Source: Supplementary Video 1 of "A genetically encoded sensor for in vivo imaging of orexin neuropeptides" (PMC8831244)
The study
The authors build OxLight1, a fluorescent sensor made by inserting circularly permuted GFP into the human type-2 orexin receptor, and test it in cultured cells, brain slices and living mice.

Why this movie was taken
It belongs to the two-photon experiments on cortical orexin around anaesthesia. A head-fixed C57BL/6 mouse, resting in a plastic tube, expresses OxLight1 (from a virus with the neuronal synapsin promoter) in layer 2/3 of the somatosensory cortex. Isoflurane is on for the first minute of imaging, then switched off, and the mouse is allowed to recover. There is one panel, in greyscale: sensor fluorescence, excited at 920 nm; the sensor is designed to get brighter when it binds orexin. A separate movie shows a control sensor that cannot bind orexin. Images were acquired at 5 Hz; the printed clock runs from 0 to 419 s. The file seems to hold about one distinct image per second. Scale bar 50 µm.

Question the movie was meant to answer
Does OxLight1 fluorescence in the cortex change after isoflurane is turned off, and if so, when and where in the field?

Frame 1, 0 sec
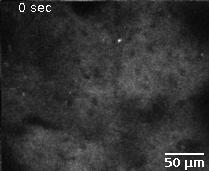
The cortex here is listening for a wake-promoting signal made far away. Orexin neurons sit in the lateral hypothalamus and send long axons to much of the brain, including cortex; other work shows that they fire most in active waking, fall nearly silent in sleep, and are inhibited by isoflurane. Their peptides are released from dense-core vesicles and can probably diffuse beyond the release site, acting over seconds to minutes. Layer 2/3 neurons carry OxLight1 in their membranes, where orexin binding reshapes the receptor and brightens its cpGFP.

The sensor forms a dim, fine-grained haze, as expected if it lies mostly in the membranes of densely packed dendrites and axons. Small dark spots about 10 µm across are probably cell bodies, whose interiors lack membrane sensor. The broader dark bands and patches are probably blood vessels or their shadows, and patchy expression may add to the unevenness. The few bright puncta could be sensor aggregates or autofluorescent granules.

The mouse is still breathing isoflurane, so orexin release is presumably low and this glow is mostly the sensor's resting fluorescence. Brightness differences between regions cannot be read as orexin levels; only change from this baseline, once the anaesthetic stops, can report release.

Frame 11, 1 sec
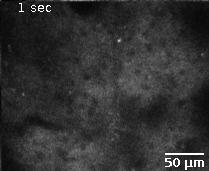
The cortex stays at its anaesthetised baseline, with no orexin response visible over this second. OxLight1 in the neuropil keeps about the same overall brightness, and the brighter territories, the vessel-like dark band and the main puncta hold their places. That is expected: isoflurane is still being delivered, so orexin neurons are probably largely suppressed, and a peptide signal carried by vesicle release and diffusion would more likely build over many seconds than within one.

The fine grain of the haze does change, but patchily and without a lasting direction. It is probably photon noise from a dim sensor, perhaps with slight tissue movement from breathing or pulse shifting the thin optical plane. This flicker sets the floor for later readings: orexin release should appear as a sustained rise across the neuropil, not as single grains brightening.

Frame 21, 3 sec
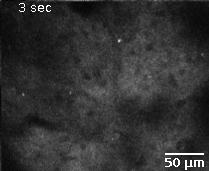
The cortex is still at its anaesthetised baseline, and OxLight1 reports no orexin release over these two seconds. The neuropil keeps its pattern of brighter and dimmer territories, and any slight overall dimming is within the flicker already seen. With isoflurane still on, this fits continued low orexin release, though a flat signal cannot by itself prove that the peptide is absent.

A small punctum within the brightest neuropil sharpens, fades and returns, while the most prominent puncta stay in place. Orexin released from a vesicle and spreading through tissue would be unlikely to blink at one spot like this; photon noise or a slight shift in depth with breathing is more likely. The same could explain why a faint rim now shows around a roughly 10 µm dark spot near the edge of the lower neuropil, possibly a cell body outlined by sensor in its membrane, which would tentatively support the earlier reading of such spots.

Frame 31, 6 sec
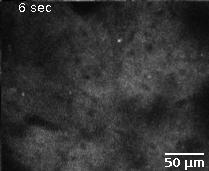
The cortex remains at its isoflurane baseline: OxLight1 shows no sustained rise across the neuropil over these three seconds, and the brighter and dimmer territories stay as they were. That fits orexin axons still releasing little peptide, and it extends the reference against which recovery must be judged.

The tissue itself is holding still. Cell-body-like spots, vessel-like bands and puncta keep their places, and pooling the first ten seconds shows the rim around the dark spot in the lower neuropil as a standing structure, with a bright granule at its edge. Its apparent loss at 6 s, the crisper vessel-like band and the reappearing punctum are therefore best read as photon noise in a dim sensor. The band's width shows no trend, so there is no sign of the vessel dilating or constricting, although isoflurane is known to dilate cortical arterioles in adult mice (PMC11568297). The lasting rim keeps open the reading of that spot as a cell or small vessel outlined by labelled membrane.

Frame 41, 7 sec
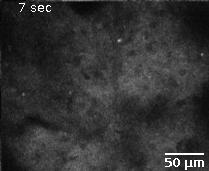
The cortex is still at its isoflurane baseline, and OxLight1 shows no sustained brightening of the neuropil over this second. With the anaesthetic still flowing, that is consistent with orexin axons releasing little peptide.

Small structures again seem to come and go: the punctum in the brightest neuropil fades, another at the field's edge sharpens, and the dark core of the vessel-like band looks narrower. None of these changes carries over from one moment to the next, and the band keeps its width to within about a micrometre, so photon noise explains them without vessel constriction or a shift in depth. Orexin acting on the sensor would brighten the surrounding membranes together, rather than make separate structures appear and disappear. A mouse that starts to wake could still change local brightness without any change in peptide, by moving the brain through the thin optical plane or by altering how much blood lies in the light path (PMC12119086).

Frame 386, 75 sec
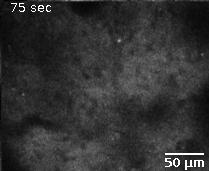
About 15 s after isoflurane was switched off, the cortex still shows no clear orexin response. OxLight1 in the neuropil keeps the brightness and regional pattern it had at 7 s, to within the frame-to-frame flicker. A delay is expected: the anaesthetic must first leave through the lungs and wash out of blood and brain, then the hypothalamic orexin neurons must resume firing, probably for long enough to empty dense-core vesicles in their cortical axons. Sensor binding is likely quick compared with those steps. Release too small or local to see by eye remains possible.

The stable haze also means that more than a minute of laser exposure has bleached little sensor, although slight bleaching could hide an equally slight rise. The tissue stays in register, with the main punctum and vessel-like band in place; that fits a mouse not yet moving vigorously, unless the images were aligned afterwards. The weaker lateral puncta and softer band at 75 s fall within the photon noise seen in the baseline.

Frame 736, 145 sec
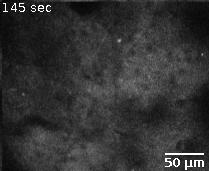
About 85 s after isoflurane was switched off, the cortex still gives no clear orexin response. Averaged over the field, OxLight1 is only about 2% above its anaesthetised level; the gain reaches 3-4% in the brightest upper neuropil but under 1% in the middle and lower neuropil. This is a slow creep since about 90 s, too small to see in single frames. Orexin neurons may already be recovering and leaking a little peptide, but such a change cannot be assigned to orexin: in another mouse carrying the non-binding control sensor, the cortex brightened by about 6% between 85 and 115 s of the same protocol.

The tissue structure has not changed. The dark spots, probably cell bodies, the dark streak above the lower neuropil and the vessel-like band are all present at the same contrast as before the anaesthetic was stopped when neighbouring seconds are pooled. Their sharper or fainter look in a single frame is photon noise, so there is no sign yet of a depth shift or of a vessel changing calibre.

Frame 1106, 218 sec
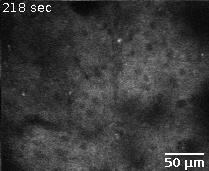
The cortex now shows the first plausible orexin response. OxLight1 only creeps up until about 180 s, then climbs steadily from roughly 185 s, about two minutes after isoflurane was switched off, and by 218 s the field stands about 16% above baseline. Upper, middle and lower neuropil rise together, by roughly 12-18%, with no single point of origin. This spread fits recovering orexin neurons releasing peptide from many axons, with diffusion carrying it across the neuropil. In another forebrain target, OxLight1 likewise stays low under isoflurane and rises after it ends, as the mouse wakes (PMC13197912).

The vessel-like areas remain darker than their surroundings, but their cores brighten by a similar fraction, probably because blurred light from nearby sensor reaches them. The dark spots, probably cell bodies, keep almost the same contrast and look clearer mainly because more light is collected; focus and vessel widths have changed little. A non-specific share is likely: the control-sensor cortex of another mouse had brightened by about 10% by this time, so only the gain beyond roughly 205 s clearly exceeds it. Falling blood volume as isoflurane's vasodilation wears off could produce such a change by absorbing less light (PMC12119086).

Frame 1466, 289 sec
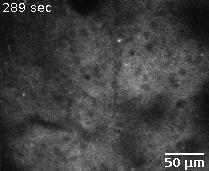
The cortex makes its largest gain in this interval: OxLight1 roughly doubles its rise, from about 16% above baseline at 218 s to 33% at 289 s. Outside one zone the climb is smooth and includes the middle neuropil (about 18 to 38%) and the lower neuropil (about 13 to 24-29%). That course fits orexin axons continuing to release peptide as the mouse wakes, faster than diffusion and breakdown remove it.

Something faster is added on top. An oblique strip about 35 µm wide across the upper field brightens abruptly at 233-235 s and again at 242-244 s, each time falling back within about a second, then steps up at about 249 s and stays up. The strip jumps from about 19 to 36% above baseline while most neuropil hardly moves. Loss of peptide and unbinding would probably not reverse so fast, and diffusing peptide would not respect a sharp strip. Its shape suggests the shadow of a vessel lying above the plane, lifting as the vessel narrows or shifts in the waking brain; similar vessel-shaped changes occur with plain GFP (PMC12119086). Part of the upper neuropil's gain is therefore probably not orexin. A punctum in the brightest neuropil becomes steadily visible while others fade, so a gradual change in focus also contributes.

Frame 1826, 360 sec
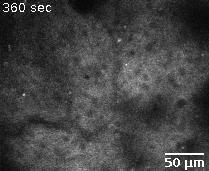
The cortex goes on brightening, but slowly. OxLight1 rises from about 33% above baseline at 289 s to 38% at 360 s, some 300 s after isoflurane was switched off. The brightest upper neuropil has nearly levelled off at 33-34%, whereas the middle neuropil gains from about 38 to 44% and the lower neuropil from 24-29 to 31-37%. A slowing rise fits orexin axons still releasing peptide in the recovering mouse, with supply coming close to matching diffusion and breakdown. Slow unbinding could also hold the signal up after release has eased, and slight bleaching could flatten it. A lasting fall in blood volume would look similar, so persistence alone does not identify orexin. The levelling of the upper neuropil should not be read as local peptide saturation, because expression and overlying vessels differ between territories.

The dark gap beneath the middle neuropil and the streak above the lower neuropil have been there since the start, probably parts of one vessel network. They look better defined mainly because the labelled tissue around them is brighter, and the measurable dark bands keep nearly the same width, so there is no evidence that these in-plane vessels constrict.

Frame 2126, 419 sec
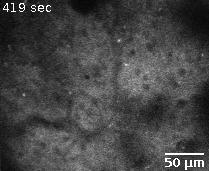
The cortex keeps its raised OxLight1 signal about 360 s after isoflurane was switched off. Since 360 s the field has crept up by at most about two percentage points, to roughly 40% above baseline; the middle and lower neuropil gain slightly and the upper neuropil is level. Orexin axons may therefore still be supplying peptide in the recovering mouse, although slow clearance or unbinding could also sustain the signal.

Several dark spots, probably cell bodies, look crisper in single frames, but their contrast comes and goes over seconds, which suits photon noise and not a new wave of release.

Across the recording, the neuropil brightens steeply from about 185 s, passes half of its final gain near 230 s, and slows to a near plateau after about 300 s. Most of the rise is broad and smooth, the slow, diffuse pattern expected of a neuropeptide; the abrupt jumps in the oblique upper strip are not. The cortex of another mouse with the non-binding control sensor gains only about 10% over the same protocol. The larger rise here is therefore probably due mostly to orexin binding, with altered blood volume and focus adding a share that one mouse per sensor cannot measure.

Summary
Orexin neurons in the lateral hypothalamus send axons to the cortex, where layer 2/3 neurons carry OxLight1 in their membranes; orexin binding should brighten the cpGFP. Under isoflurane, which suppresses OxLight1 signals elsewhere in the forebrain (PMC13197912), the neuropil stayed dim and steady for the first minute. It was unchanged at 75 s and only about 2% brighter at 145 s, which probably reflects anaesthetic washout followed by recovery of firing and peptide release. The signal then climbed steadily from about 185 s, roughly two minutes after isoflurane stopped, to about 16% above baseline at 218 s, 33% at 289 s and 38-40% from 360 s to the end. Upper, middle and lower neuropil all brightened, unevenly; the probable vessels stayed darker than their surroundings but also brightened in proportion. This slow, diffuse course fits volume transmission by a neuropeptide, with continued release or slow clearance maintaining the signal. Abrupt jumps in one strip of upper neuropil do not fit it and probably have a vascular or mechanical origin.

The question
Yes: OxLight1 fluorescence rises after isoflurane is turned off. The steep rise begins near 185 s, is half complete near 230 s and slows after about 300 s. It spreads across the neuropil instead of starting at discrete release sites: by the end it is about 34% in the brightest upper neuropil, 47% in the middle and 33-39% in the lower. In the companion movie, from another mouse with the non-binding control sensor, the cortex brightens by about 6% from 85-115 s and reaches about 10% by 210 s. The rise here is therefore about four times larger, but its first 10%, up to about 205 s, is within what the control shows. The movies answer whether, when and where clearly, and support orexin as the main cause, though one mouse per sensor cannot give the exact share.

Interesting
First, an oblique strip about 35 µm wide across the upper field jumps from about 19 to 36% above baseline for 2-3 s at 233 and 242 s, then steps up lastingly at about 249 s, while most neuropil hardly moves. A vessel above the plane may narrow or shift as the mouse wakes and let more light through; blood in the light path is known to alter even plain GFP under two-photon imaging (PMC12119086). Confidence is high for the jumps and their shape, moderate for a non-orexin cause and low for constriction; a plasma dye, a second reference fluorophore and video of the mouse would test it.

Second, the control cortex brightens earlier, before OxLight1 clearly rises here. Recovery of vessel tone or movement could differ in timing between the two mice, so subtracting one trace from the other would mislead. Confidence is high for the timing and low for the cause; both sensors, or a sensor and a reference dye, should be followed in one mouse with EEG and EMG.

Third, fine structure stays nearly constant until about 230 s, then drifts slowly: one punctum in the brightest neuropil becomes steadily visible while others fade. Dark spots, probably cell bodies, and vessel-like bands were present all along and keep similar contrast and nearly the same width. The plane has probably settled at a slightly new depth. Confidence is moderate; fast z-stacks would measure it.

